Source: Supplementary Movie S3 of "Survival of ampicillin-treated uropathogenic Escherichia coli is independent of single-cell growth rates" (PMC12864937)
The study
The authors grow uropathogenic Escherichia coli (clinical isolate CFT073) in a microfluidic device, expose the cells to ampicillin, wash the drug out, and follow single cells by time-lapse microscopy to examine how growth before treatment relates to each cell's fate.

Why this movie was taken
It is one of a set of example movies in rich (LB) medium, each following a chosen cell before, during and after the drug. Cells express yellow fluorescent protein (YFP) from a plasmid; fluorescence is shown in green, merged with phase contrast in red. Loss of cell fluorescence is used as the sign of lysis. The large outer circle is the wall of an SU-8 microchamber on the coverslip; the small inner circle is an SU-8 pillar supporting the membrane above. LB flows constantly; 50 µg/ml ampicillin is present from 148 to 388 min (labelled "AMP"). One image every 4 min, 0 to 796 min on the printed clock. Scale bar 10 µm. The white arrow marks the cell of interest.

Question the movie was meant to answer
How do the arrowed cell and the other cells in the chamber behave before, during and after ampicillin, and what becomes of each?

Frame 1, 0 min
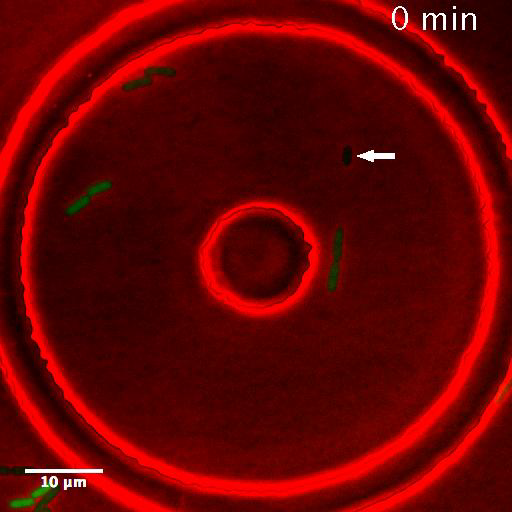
Uropathogenic *E. coli* are held here in a shallow chamber under a membrane and fed by flowing LB, so each cell's history can be followed. A growing rod elongates by inserting new peptidoglycan into its side wall, then builds a septum at midcell and splits. Ampicillin acylates the penicillin-binding proteins that cross-link this wall. In other work, cells that keep growing while cross-linking is blocked usually lyse, whereas slow or non-growing cells often survive longer. The experiment asks whether growth before the drug predicts each cell's fate.

At time zero, with no drug for another 148 min, three pairs of cells in the chamber look well into the division cycle. Each consists of two rods of roughly 3–4 µm joined end to end or slightly offset, as expected of sisters finishing or just past septation. All carry YFP at differing levels, probably reflecting variation in plasmid copy number or expression.

The arrowed cell differs: it is single, only about 2.5 µm long, and has little or no detectable YFP. Its phase-dark body suggests it still holds dense cytoplasm rather than being an emptied ghost. It could be dormant, lagging, plasmid-free or already dead; one frame cannot show whether it grows. With so little YFP, fluorescence loss would be a weak lysis test for this cell.

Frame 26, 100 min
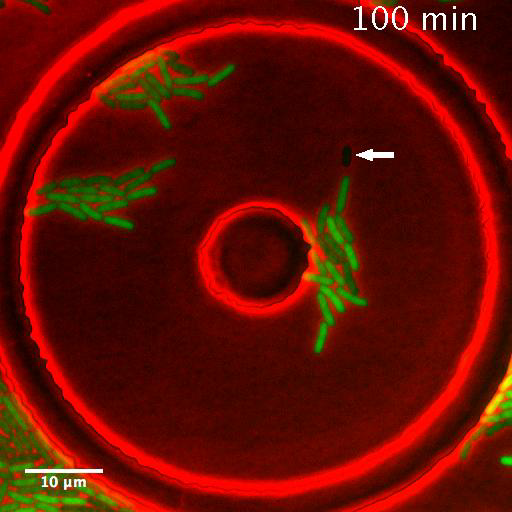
The three founding pairs are in rapid, roughly synchronous growth in drug-free LB. Each has gone from two cells to a microcolony of roughly 16, about three doublings, or one every 30–35 minutes. Rod length stays near 3–4 µm as numbers rise, so elongation and septation remain coupled. Daughters slide alongside one another and push outward, packing against the chamber wall or pillar. YFP per cell also rises in most cells, so synthesis and maturation are outpacing dilution by division, probably as expression recovers from an earlier slower state.

The arrowed cell has neither lengthened nor divided. It gives only a faint signal, about a tenth of its growing neighbours', which could be a little YFP or autofluorescence. Siblings of the pillar lineage grow within a few micrometres of it, so local nutrient shortage is unlikely. Plasmid loss alone would explain the low signal but not the arrest, and a short lag now looks less likely. Its persistent phase-dark body fits dormancy, though a dead but unlysed cell remains possible. The dividing lineages, all actively building wall, should be the more vulnerable when ampicillin arrives in 48 minutes.

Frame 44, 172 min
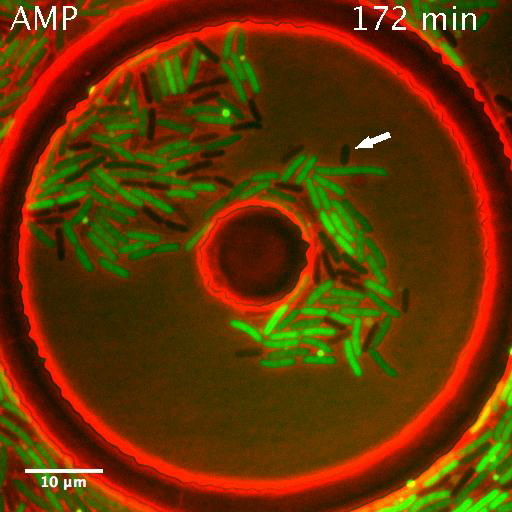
Ampicillin is now killing the fast-growing lineages in less than one generation, but only after they grew on in it. For the first 12 minutes of drug the two wall colonies merged, cells spread around the pillar, and total YFP-bearing area still rose by about a quarter, close to the pre-drug rate. The rod beside the arrowed cell lengthened from about 6 µm at 140 min to about 9 µm at 160 without dividing, then stopped, so its division was probably blocked before its elongation. At 160 min most cells still held YFP, but by 172 min dozens of rods across all three lineages have lost it. Probably the growing wall, opened by hydrolases without matching cross-linking, tears under turgor and spills the cytoplasm. Raised fluorescence in the medium fits YFP release, though display scaling could contribute. Most lysed cells remain rod-shaped, suggesting local failure of an otherwise intact sacculus; small bright bodies are perhaps extruded cytoplasm. Close relatives differ in timing, probably through cell-cycle stage or wall state.

The arrowed cell, though jostled by a neighbour, has still not grown. The brighter medium now swamps its faint signal, so YFP loss cannot be read there. Because freshly lysed rods also look dark, its dark body is weaker evidence for intact cytoplasm than I suggested.

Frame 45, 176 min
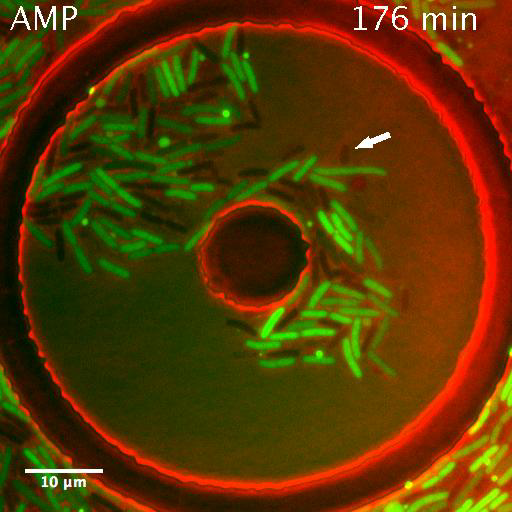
Lysis is still spreading through the colonies, and it is abrupt in each cell: one of the brightest rods at the lower edge of the pillar lineage lost its YFP within these 4 minutes yet left a rod-shaped remnant. Several more rods beside the pillar and many in the wall colony did the same, while immediate neighbours kept their signal. That all-or-none loss fits sudden envelope rupture better than slow leakage or dilution. New rounded YFP-bearing bodies, the largest over 1 µm across, have appeared in the wall colony; these are probably cytoplasm bulging through wall breaks, still held by membrane. The long rod beside the arrowed cell stays fluorescent at about 9 µm, the length it reached by 160 min. Elongation has therefore stopped while its envelope still holds.

The arrowed cell has kept its size and place. Its paler body is not evidence of lysis, because an isolated dark rod on the same side faded too as the background shifted, while those across the chamber stayed dark.

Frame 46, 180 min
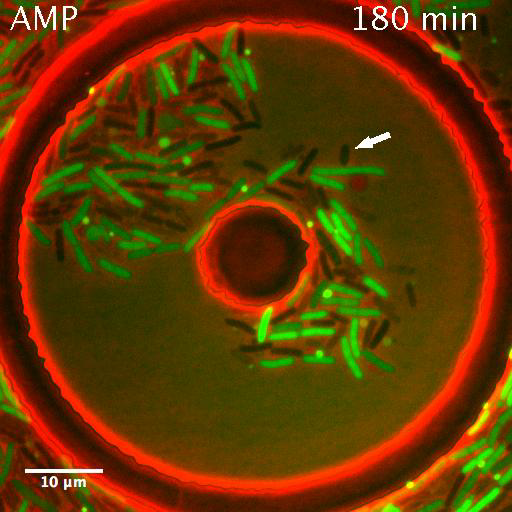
Envelope failure continues cell by cell. Over these 4 minutes a rod just beside the long cell near the arrow lost its YFP, as did several in the lower pillar lineage and more in the wall colony. Yet a tight cluster of bright rods beside the pillar kept its signal, so close neighbours under the same drug fail at different times, probably reflecting cell-cycle stage or how much wall damage each has accumulated. New compact YFP bodies and two wider, irregular fluorescent patches in the wall colony suggest that some cytoplasm bulges or spreads out through wall defects before dispersing. The long rod, at about 9 µm, stays fluorescent but has added no length for 20 minutes, time enough for it once to have grown by half; its length may reflect blocked septation.

The arrowed cell is unchanged in size and place. The extreme paleness of the last frame was an imaging shift, because it has largely reversed. But the cell is still paler than at 156 min, while the intact long rod beside it is as dark as ever. The loss of nearby bright halos may contribute, or the cell may have lost some density. It now looks about as dark as the newly lysed rod nearby, so its viability remains undecided.

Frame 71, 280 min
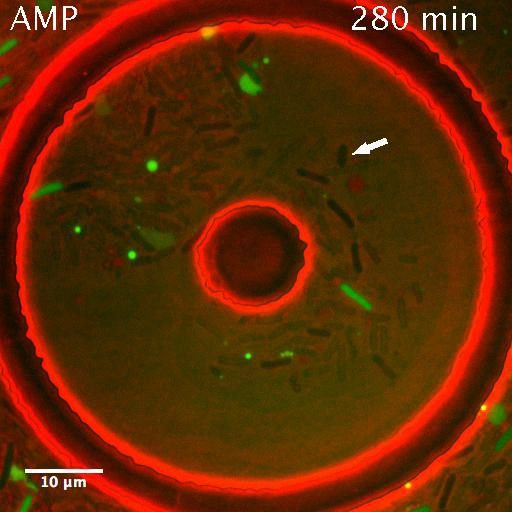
Ampicillin has nearly cleared the growing lineages, and the rate of killing has changed. Most remaining YFP-bearing rods lysed by 212 min, including the long rod beside the arrowed cell, which emptied between 188 and 192 min. After 232 min only occasional losses followed, leaving two clear fluorescent rods, one near the pillar and one at the wall. They differ: the wall rod holds its length at about 4.7 µm, but the pillar rod creeps from about 4.8 to 5.2 µm between 236 and 280 min. That is roughly a tenth of the pre-drug rate, so it still enlarges its wall under the drug, and damage probably keeps accumulating. Slow growth may simply be postponing its failure.

A late wall-colony rod spread into a broad, dim patch between 248 and 264 min, suggesting a weakened wall giving way before its contents dispersed. Compact YFP bodies persist, probably still membrane-enclosed. Many lysed rods have meanwhile faded to faint outlines as they lose residual material.

The arrowed cell shows no clear growth. Its darkness has held level since 180 min, while the lysed long rod beside it has lost most of its contrast. That favours retained contents, but several rods that lost YFP by 212 min are still as dark, so its viability stays open.

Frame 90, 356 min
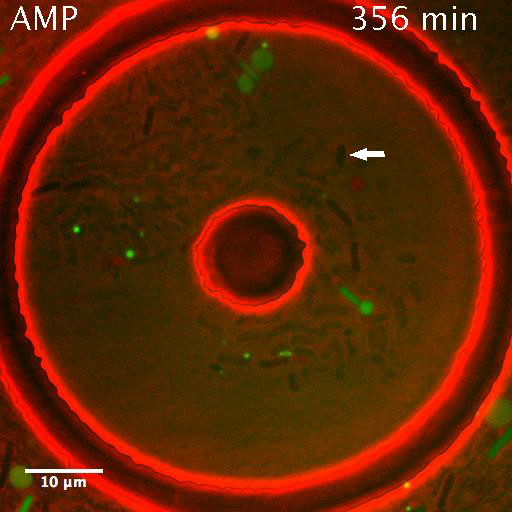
Ampicillin is still breaking envelopes more than three hours after it arrived, and both remaining fluorescent rods have now failed, in different ways. The wall rod, which was not measurably lengthening, dimmed by 284 min, had lost its YFP by 288 and left a dark, rod-shaped remnant, much as in earlier lysis. The pillar rod kept lengthening slowly, to about 5.6 µm at 324 min, but by 328 min a round bulge over 1 µm wide had formed at one pole. The bulge reached nearly 2 µm by 356 min while the rod dimmed, so turgor is probably pushing membrane-bound cytoplasm through a polar wall defect. Continued slow wall growth fits gradual damage in this cell, but the wall rod shows that lack of visible elongation was not protective by itself.

Released bodies are also short-lived. One compact YFP body dimmed by 332 min and was gone by 344, probably because its unsupported membrane ruptured, while those near the top of the wall colony swelled and dimmed.

The arrowed cell neither grows nor bulges. It stays dark while a neighbouring lysed rod has nearly faded away, modestly favouring retained contents, but not proving viability.

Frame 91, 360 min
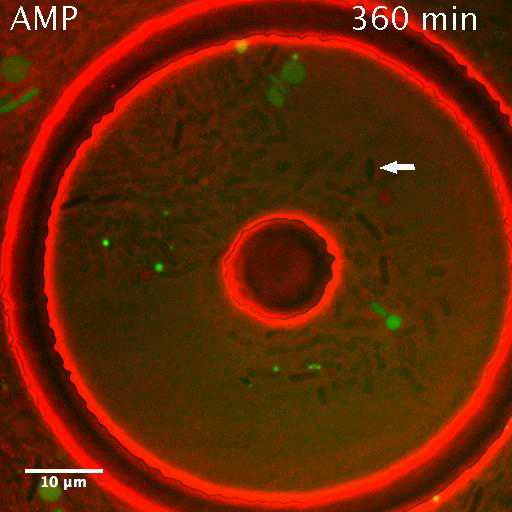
The bulging rod beside the pillar is still emptying into its polar bulge. In these 4 minutes the bulge grew slightly, to about 2 µm, while the rod-shaped part dimmed and looks a little shorter. This fits turgor driving cytoplasm through the wall defect into a membrane-bound sac, leaving the sacculus behind. The sac keeps its YFP, so its membrane is probably still sealed. This is much slower than the abrupt losses seen early in treatment, perhaps because the hole is small or the membrane holds after the wall gives way.

The whole field shifted together, so the displacement is not cell movement. It brings into view two slender fluorescent rods and a dim sphere over 3 µm wide outside the chamber. Some cells there have therefore kept YFP through 212 minutes of ampicillin, though their history is unknown.

The compact bodies in the wall colony persist. The arrowed cell is unchanged in size and in its position relative to the pillar, with no bulge; its viability remains unresolved.

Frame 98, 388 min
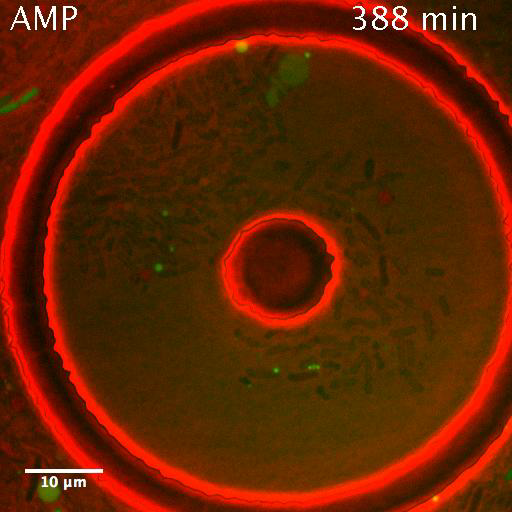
The last fluorescent rod in the chamber has lysed 24 minutes before the end of ampicillin. Its polar sac swelled slowly for half an hour, but between 360 and 364 min the YFP vanished from sac and rod together, leaving a faint rod outline. This suggests that the two still shared one cytoplasm, which emptied when the stretched membrane burst. The sac was then about 2 µm wide, close to the radius of about 0.9 µm at which bulges burst in E. coli treated with cephalexin, although those usually last only about 3 minutes [PMC8372035]; here the wall opening probably widened unusually slowly.

Other membrane-bound bodies are failing too. Those near the top of the wall colony dim, and the large sphere outside the chamber disappears by 376 min. A compact body in the wall colony and a dark rod at its edge both vanish between 364 and 368 min, through rupture or perhaps detachment in the flow.

No YFP-bearing rod remains inside, though the slender rods outside keep theirs after 240 minutes of drug. The arrowed cell stays short, dark and unbulged. Its response to drug-free LB is now the decisive test: regrowth would prove viability, while continued arrest would not distinguish dormancy from death.

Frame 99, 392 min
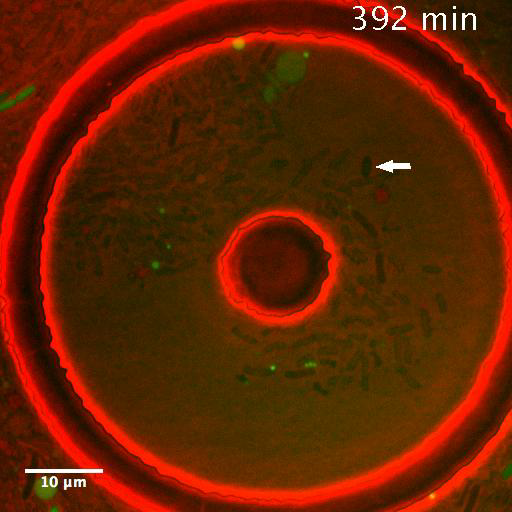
Ampicillin has just been replaced by drug-free LB, and no cell responds visibly in these first 4 minutes. That is too short to judge recovery: even at the pre-drug rate of one doubling every 30–35 minutes, a 2.5 µm rod would lengthen by only about 0.2 µm. Resumption could also lag after washout, because β-lactams acylate penicillin-binding proteins covalently and stably, so a survivor probably needs new enzyme as well as wall repair.

The arrowed cell remains short, dark and in the same position relative to the pillar, the whole field having shifted together. It also shows no YFP, so expression has not visibly begun. The membrane-bound bodies in the wall colony and near its top persist, with no new rupture. The fluorescent rods outside the chamber keep their YFP, so their envelopes probably outlasted the full treatment, though neither they nor the arrowed cell has yet shown growth.

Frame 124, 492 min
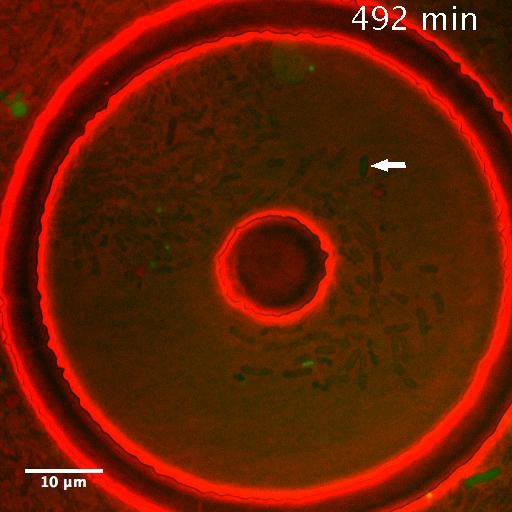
Removing ampicillin does not immediately end the killing. Beside the chamber, two slender YFP-bearing rods joined end to end form a sharp kink by 436 min, and a round bulge appears at their junction by 448 min, an hour after washout. It swells to about 2 µm by 492 min while the adjoining rods shorten and dim, so cytoplasm is probably pushing out through a damaged wall, perhaps at an unfinished division site. Penicillin-binding proteins that stay acylated, or wall defects already made, could explain this delay. I suggested that these envelopes had outlasted the treatment; at least one had not escaped lethal damage. Another fluorescent rod outside, on the opposite side, swings fully into view by about 460 min and stays intact at about 5 µm.

Inside, membrane-bound bodies keep failing: one in the pillar lineage is gone by 408 min, another in the wall colony dims sharply between 460 and 476 min. The arrowed cell remains about 2.5 µm long and undivided after 104 minutes in drug-free LB. That rules out prompt resumption at the pre-drug rate, but not a longer lag. A trace of signal, barely above its surroundings, has crept up in it since about 470 min and is absent from lysed rods; it hints at renewed YFP synthesis but is still close to the limit of detection.

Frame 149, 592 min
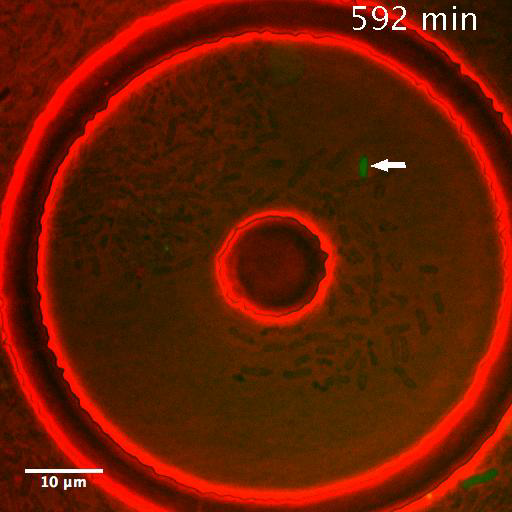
The arrowed cell is alive and waking: after more than eight hours of apparent dormancy, it is making YFP. A trace at about 490 min is clear by 528 and then roughly doubles every half hour or so through 592, while nearby lysed rods stay dark, so a display change cannot explain it. The cell must carry the plasmid, transcribe, translate and hold its products behind a sealed envelope, which rules out the dead and plasmid-free readings I had left open. Because YFP needs time to mature, synthesis probably restarted before the glow. Its body also darkens again in phase contrast, as expected if it is rebuilding dense cytoplasm. Length is still only about 2.5 µm, with no division, so gene expression is recovering ahead of clear growth. Probably its wall-building was nearly idle during ampicillin, giving the drug little to corrupt.

The delayed casualty outside the chamber finishes lysing: its sac vanishes between 520 and 524 min, and an adjacent rod loses its YFP between 540 and 548. Most remaining membrane-bound bodies inside fade. The rod outside on the opposite side stays fluorescent, with no measurable change in length and little in brightness.

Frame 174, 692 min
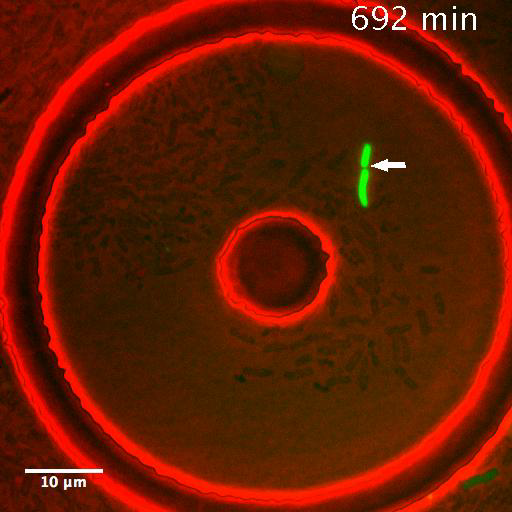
The arrowed cell has resumed growth and divided, so it survived as a cell that can reproduce. It lengthens slowly at first, from about 2.5 µm at 592 min to 3.2 µm at 624 and 4.4 µm at 656, then faster, to 6.1 µm at 676 and just over 8 µm end to end at 692. A pinch cuts into its YFP by 676 and two daughters are separate by 684. The last stretch, doubling in about 35 minutes, approaches the pre-drug rate, so ribosomes and wall enzymes were probably rebuilt step by step. YFP rises even as volume increases, until it reaches the display limit near 660 min, so synthesis is outrunning dilution.

Smooth elongation without bulging, followed by septation, shows that both side-wall and septal synthesis work again. The split is uneven, roughly 3 and 5 µm, perhaps because division lagged behind elongation in this first cycle. Surviving by dormancy fits persistence rather than resistance, though the regrown cells have not been re-exposed to drug.

No lysed rod recovers. The fluorescent rod outside stays about 5 µm long, so retained YFP alone still does not mean regrowth.

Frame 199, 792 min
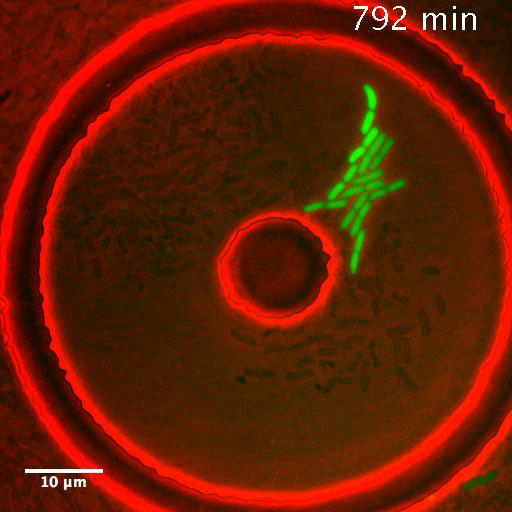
The revived cell has founded a fast-growing lineage, so its dormancy was a reversible state rather than an inherited slow-growth defect. Its two daughters become roughly 20 cells in 100 minutes, about one doubling every 30 minutes, matching the drug-sensitive lineages before ampicillin. The longer daughter divides first, by 708 min, and the shorter by 724, so the uneven first split soon gives way to rods mostly of about 3–4 µm. End-to-end chains then buckle and slide alongside one another, and one branch reaches the pillar. No cell bulges or lyses, so wall synthesis appears fully restored.

YFP per cell now falls in many descendants, most of all in rods on the side facing the chamber wall, while those at the end of the chain farthest from the pillar stay brighter. The lineage's total YFP still rises, but more slowly than its area, so synthesis continues while rapid growth dilutes it, perhaps with uneven plasmid inheritance. This reverses the earlier balance.

None of the lysed rods recovers, and the last faint sac near the top of the wall colony is gone. The rod outside neither elongates nor clearly changes brightness. Inside the chamber, only the cell that was not growing before ampicillin leaves descendants; this fits persistence, though one survivor cannot establish a rule.

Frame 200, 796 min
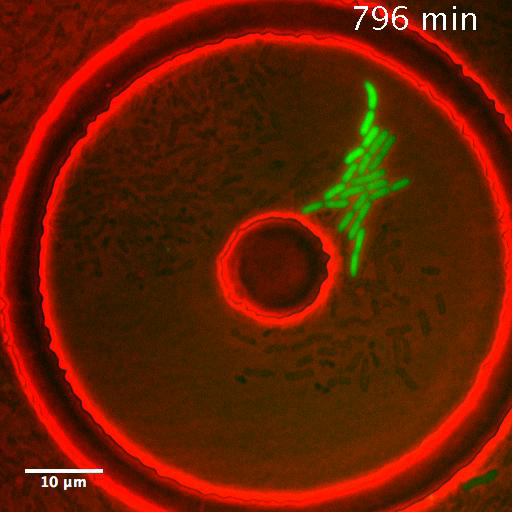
The revived lineage is still growing at full speed, and 4 minutes is enough to show it. The colony lengthens from about 25 to 26 µm, its side branches spread about 6% farther apart, and its cell area rises by roughly 7–9%, close to the 8–10% expected from a doubling time of 30–35 minutes. Rods near its middle elongate and push the outer cells outward. The pair nearest the pillar's flank remains pinched at midcell, and no cell bulges or loses YFP, so elongation and septation are still working together.

The dimmest descendants lie directly beside bright ones, although all share the same medium. YFP level therefore probably follows ancestry, through uneven inheritance of plasmid or protein, more than location.

The lysed rods show no recovery, and the dim rod outside does not measurably lengthen. At the end, the chamber's fast-growing founders have left only remnants, while the dormant cell has repopulated it, as expected of a persister.

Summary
Growing *E. coli* must keep opening and resealing the peptidoglycan wall that resists turgor, and ampicillin blocks the resealing. Three founding pairs doubled every 30–35 minutes in LB, while the arrowed cell, single and with only a faint signal, did not grow. The lineages kept growing at nearly full rate for the first 12 minutes of drug, yet by 24 minutes (172 min) dozens of rods had lost YFP. Most of the rest followed by 212 min, usually abruptly and leaving rod-shaped remnants. A few failed slowly: one rod crept from about 4.8 to 5.6 µm under the drug, pushed cytoplasm into a polar sac from 328 min, and emptied by 364 min. No YFP-bearing rod remained in the chamber at washout (388 min).

The arrowed cell stayed about 2.5 µm long throughout treatment and for more than three hours afterward. A trace of YFP at about 490 min was clear by 528; elongation became plain after 600 min, and two daughters were separate by 684 min. Its lineage then doubled about every 30 minutes, reaching roughly 20 cells by 792 min. Probably its wall synthesis was nearly idle during treatment, leaving little for ampicillin to corrupt.

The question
The movie answers this clearly for the arrowed cell and the chamber's growing lineages. The arrowed cell was non-growing before ampicillin (0–144 min), did not grow during it (148–388 min), then revived and multiplied (490–796 min). The growing founders' descendants lysed during treatment (160–364 min), and none regrew.

It answers only partly how growth determines fate. One survivor cannot give a survival rate, and the study's companion movies show the opposite cases: a growing cell that survives ampicillin and a non-growing cell that lyses. Here too, one rod that had stopped lengthening still lysed, by 288 min. The arrowed cell's dark body could not prove viability before YFP appeared. Crowding blurs individual lysis times. Persistence fits best, because the arrest was reversible and growth returned to normal. Resistance was not tested here, but in a companion movie the progeny of another survivor mostly lost fluorescence within an hour of re-exposure.

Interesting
First, the arrowed cell made YFP before it clearly grew, detectably from about 100 and clearly by 140 minutes after washout. Its waking may be staged, with gene expression restarting before wall growth; the order is fairly certain, the cause is not. In other work, ampicillin concentration affects when *E. coli* persisters resuscitate [PMC10090945]. Ribosome and wall-synthesis reporters, in many dormant cells with and without drug, would show whether exposure delays waking here.

Second, a bulge formed at the junction of two rods outside the chamber about an hour after washout, and it burst between 520 and 524 min. The delay is clear; lasting PBP acylation or existing wall damage could explain it. Varying exposure time while labelling active PBPs and new peptidoglycan would help separate these.

Third, another outside rod, fully in view from about 460 min, stayed about 5 µm long and kept YFP to 796 min, dimming slightly. It could be damaged, dormant or dead with a sealed envelope; I am unsure, because its history is unknown and dimming could include photobleaching. Membrane-potential and permeability dyes, followed by longer recovery, could distinguish these states.

